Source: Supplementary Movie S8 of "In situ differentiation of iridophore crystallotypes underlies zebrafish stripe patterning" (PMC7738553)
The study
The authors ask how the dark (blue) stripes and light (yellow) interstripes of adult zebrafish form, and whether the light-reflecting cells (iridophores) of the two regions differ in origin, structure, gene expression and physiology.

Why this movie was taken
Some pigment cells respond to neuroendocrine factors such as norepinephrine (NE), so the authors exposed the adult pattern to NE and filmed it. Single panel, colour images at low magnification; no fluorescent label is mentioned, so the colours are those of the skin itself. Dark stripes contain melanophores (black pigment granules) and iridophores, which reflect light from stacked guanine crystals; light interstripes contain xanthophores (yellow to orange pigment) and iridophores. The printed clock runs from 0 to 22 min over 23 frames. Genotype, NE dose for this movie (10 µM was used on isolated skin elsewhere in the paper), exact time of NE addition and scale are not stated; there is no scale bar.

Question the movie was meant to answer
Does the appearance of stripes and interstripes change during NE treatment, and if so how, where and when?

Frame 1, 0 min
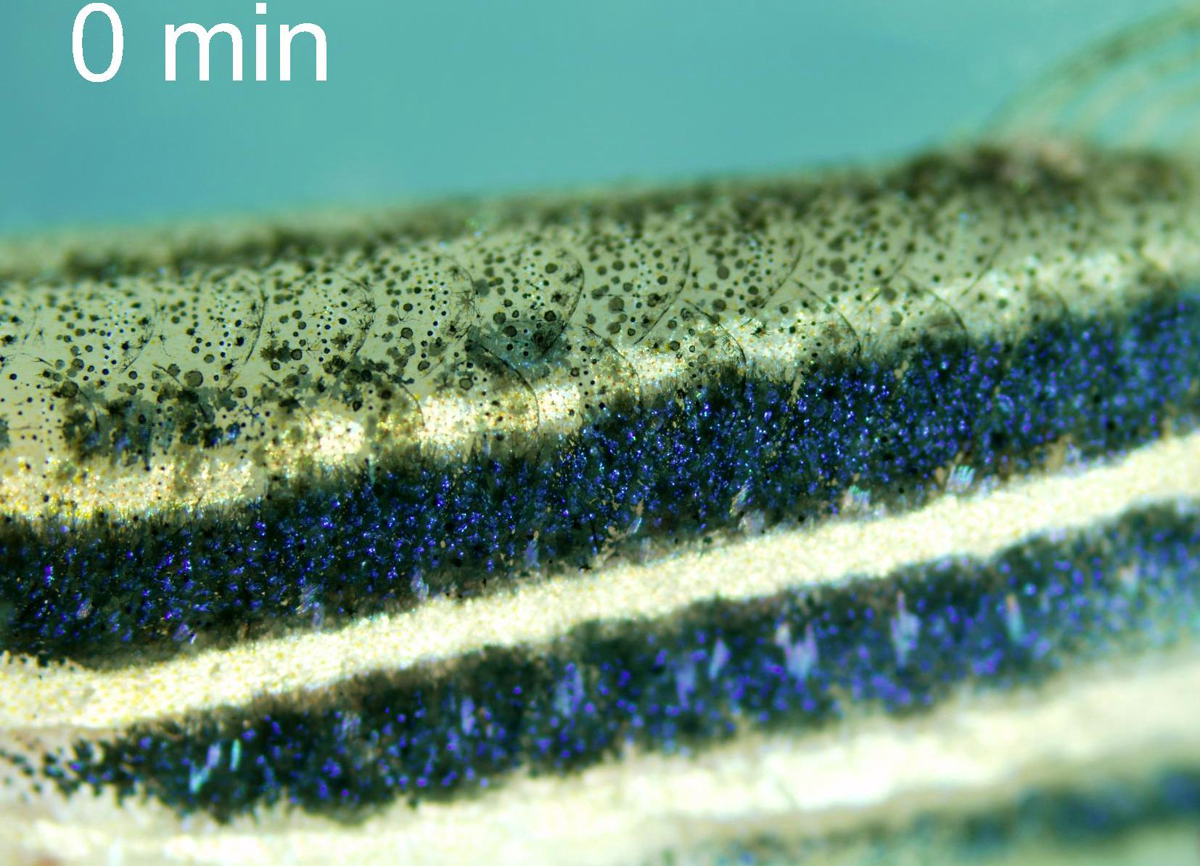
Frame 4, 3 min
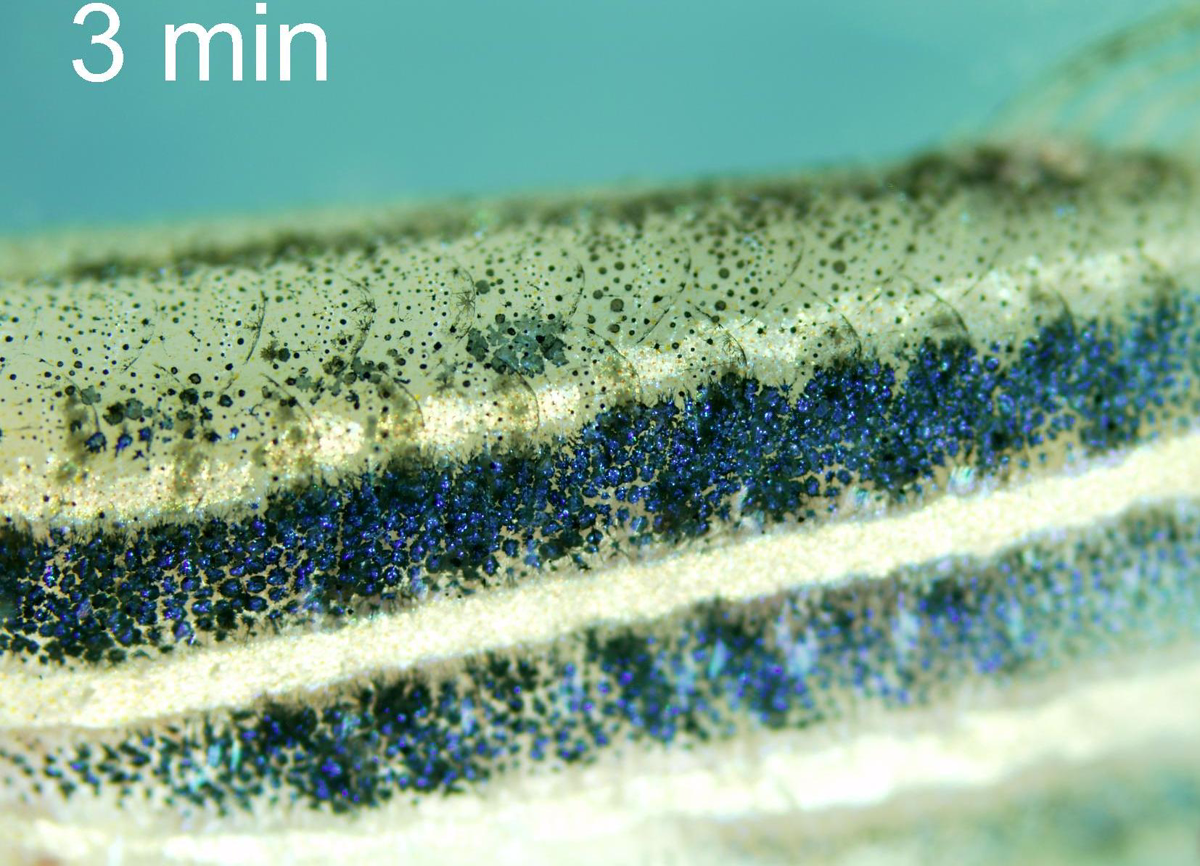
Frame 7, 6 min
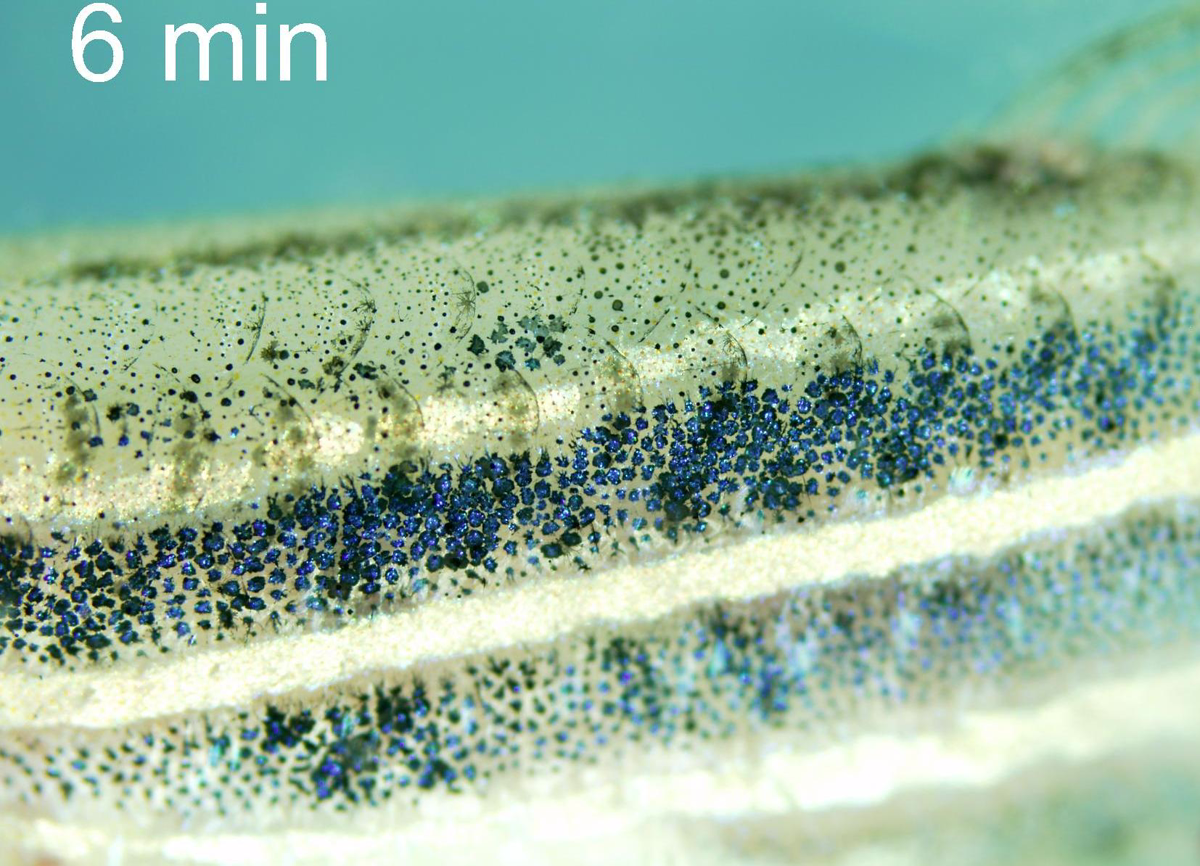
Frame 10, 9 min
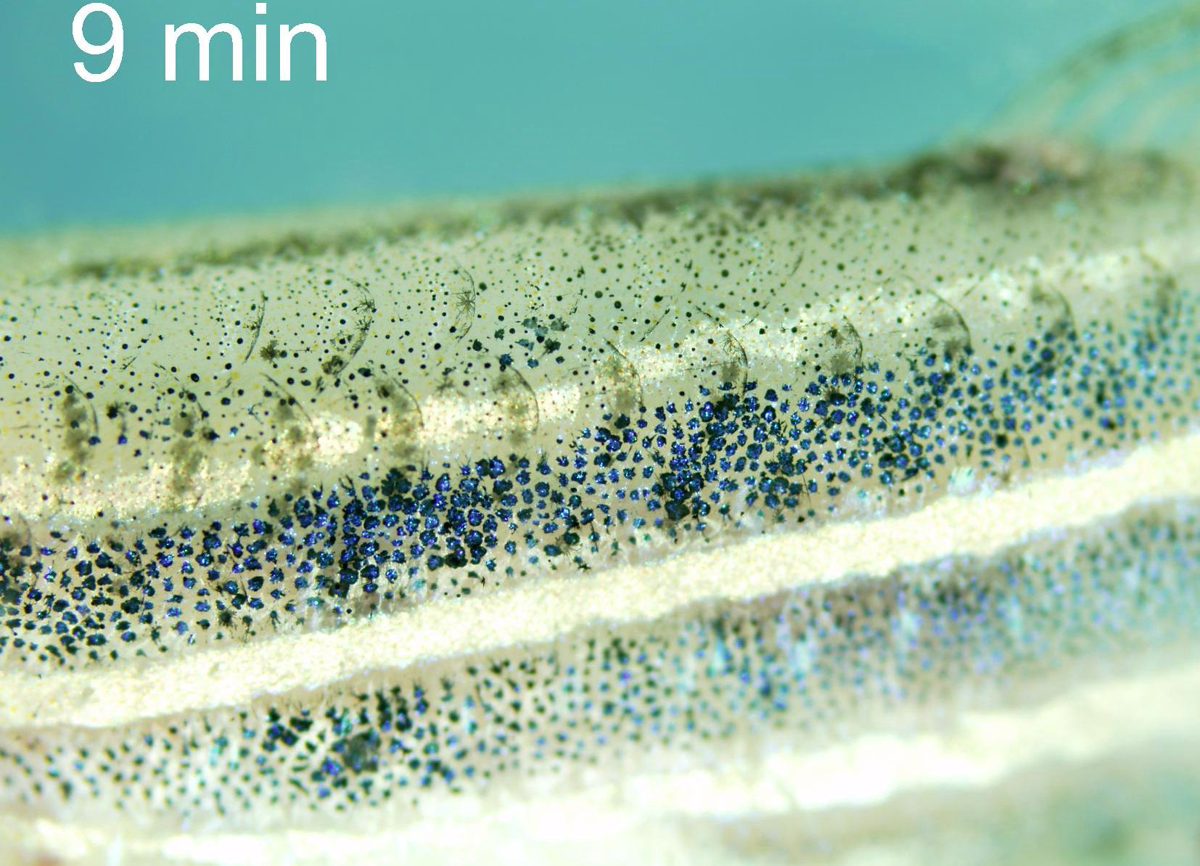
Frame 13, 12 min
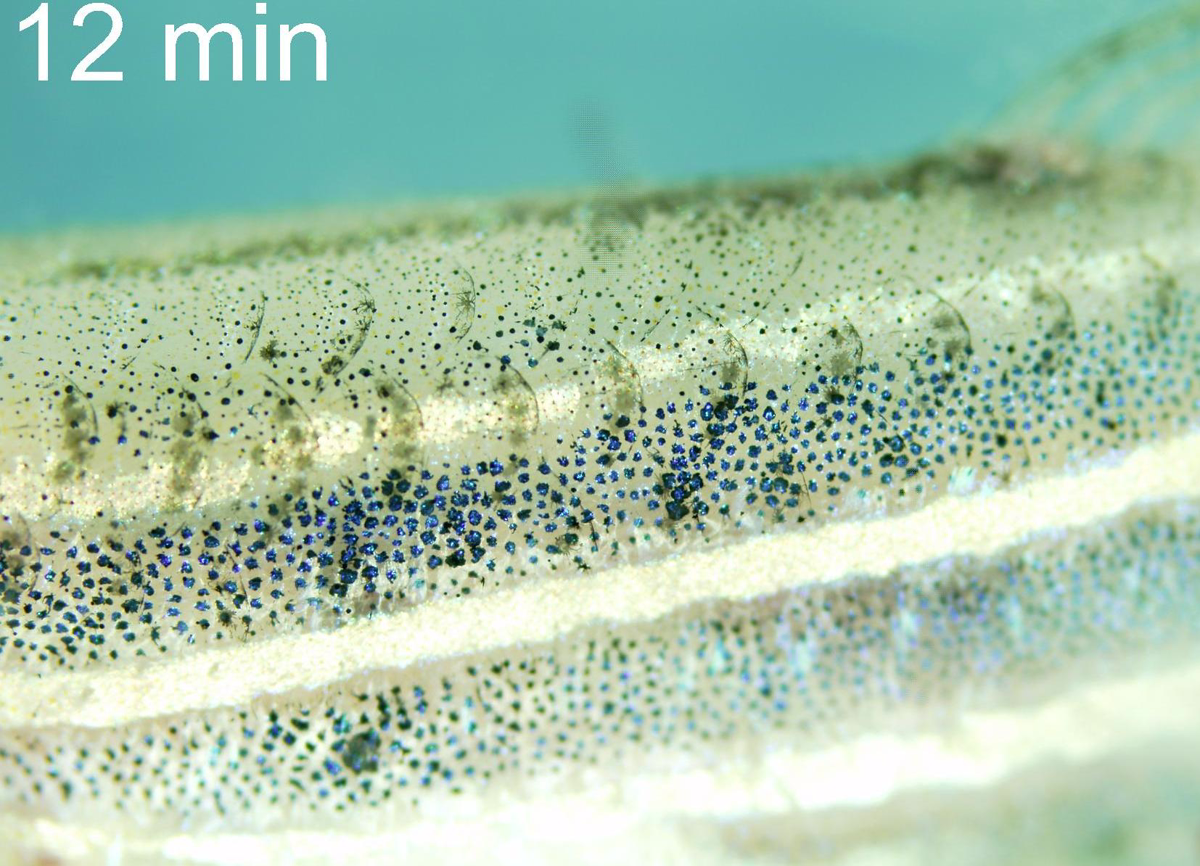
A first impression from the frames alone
No visible iridophore response in the interstripe while its xanthophores and the neighbouring stripes respond. Frames: yellow xanthophore spots fade in the interstripe by about 6 min, so the drug effect reaches this region, yet the reflective sheet beneath keeps its hue and brightness apart from the general image brightening. Inference: stripe and interstripe iridophores may differ in receptors or in crystals able to move. The brightest parts of the sheet are near saturation, so a small shift could be hidden.

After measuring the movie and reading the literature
Interstripe reflective cells ignore norepinephrine, as paper states
After norepinephrine most blue stripe reflections turn greener, while the few readable parts of the pale band show no such change apart from shrinking yellow pigment spots; the paper itself reports this difference with proper spectra.

What cannot be shown comes first. The pale interstripe is overexposed: green is clipped in 28% of its pixels at the start and 43% at the end, while the water brightens too. Steady brightness is therefore untestable. Hue can be read in only 1,836 of 47,550 pixels, half of them at the left edge. There is one fish and no vehicle control.

Within those limits the first reader saw correctly. Yellow xanthophore spots shrink in minutes: yellow excess falls from 70.9 to 37.8 by 6 min, with some return late. Fig. 5f insets show that this is pigment aggregation. The readable non-yellow sheet shows no blue-to-yellow shift. Its blue/green ratio drifts from 0.866 to 0.882, the opposite direction, while water stays level. By segment 8 of 10 rise, two fall slightly, and red/green creeps up in all ten, so the sheet is not perfectly constant. Residual pigment loss and general brightening may explain this (inference). An injected shift of 1% in each channel at the end would be hidden by that drift; 2% would not. Small shifts stay open.

The stripes supply the positive control. Of 209 blue glints, 182 become greener by 12 min and 10 go the other way. Contracting melanophores expose a beige background that inflates this, but among glints whose surroundings stay darkest, 20 of 28 still turn greener and 3 do not.

The best explanation is the authors' own. Ordered crystal stacks in stripe iridophores change their reflection under norepinephrine; disordered, broadband interstripe crystals do not change grossly. I put that at about 0.9, and most of the weight is the paper's hyperspectral data, not the movie. The cause is untested here: interstripe cells might lack a receptor, or their crystals might move without a change of hue. A drop in upper-interstripe sparkle (103 to 76) fits the latter but is confounded by pigment.

The source paper states the finding: a shift of about 120 nm in the stripe, only minor change in the interstripe (Fig. 5e, n=4 fish), 'only stripe iridophores change their color', and interstripe platelets 'refractory to NE'. Fig. 3 shows the two crystal arrangements and their narrow and broad reflection. That answers the first reader's request for spectra. Later work in isolated scales ties the colour change to dynein-driven crystal tilting. No other movie is an NE experiment by its legend; the one opened is developmental. Nothing here is new beyond the paper.

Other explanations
1) Saturation hides a real shift: true for brightness and for small hue shifts. A gross shift is about 0.05, because Fig. 5e is spectral.
2) Interstripe crystals move, but disordered broadband reflection shows no hue change: not excluded; about 0.2. Supplementary Fig. 9's legend says simulated disordered reflection changes very little with light angle, so tilting could be silent (inference). Reduced upper-interstripe sparkle fits but is confounded. The test needed, crystal motion or diffraction in the interstripe, cannot be run here.
3) Stripe change is only melanophore contraction exposing beige background: inflates the fixed-point values (surround 16 to 68); the strictest set still gives 20 of 28, and Fig. 5e is measured on individual cells. About 0.05 as the sole cause.
4) Drug does not reach the interstripe: against it, xanthophore spots shrink within 3-6 min; direct access to the iridophores beneath is not shown.

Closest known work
PMC7738553 (source; opened in passages, Figs 3 and 5 viewed): same comparison with a better method and the same conclusion; nothing is left as new. It cites its ref. 43, not opened, for iridophores of different shapes responding differently to NE.
PMC11161791 (opened in passages): NE tilts crystals about 20 degrees by dynein in zebrafish scale iridophores, blue to yellow in about 7 min. Same drug and time scale; differs in using isolated scales, with no interstripe comparison in the passages read.
PMC4446668 (search abstract only): dense versus loose iridophores and Tjp1a; no NE in the opening shown.

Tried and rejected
Glints re-detected per frame on dark surrounds: rejected because beige gaps enter the set (lower-quartile hue 204 to 116 by frame 3). Sparkle loss at fixed points in the upper interstripe (38 to 10): partly drift; after registration 41 to 21, still confounded by pigment. Whole-interstripe B/G (0.866 to 0.917): rejected as an iridophore signal. My first statement that any 2% yellowward shift would have been visible: narrowed after injecting into the last frame. Late partial return of yellow: small, one fish, not pursued.

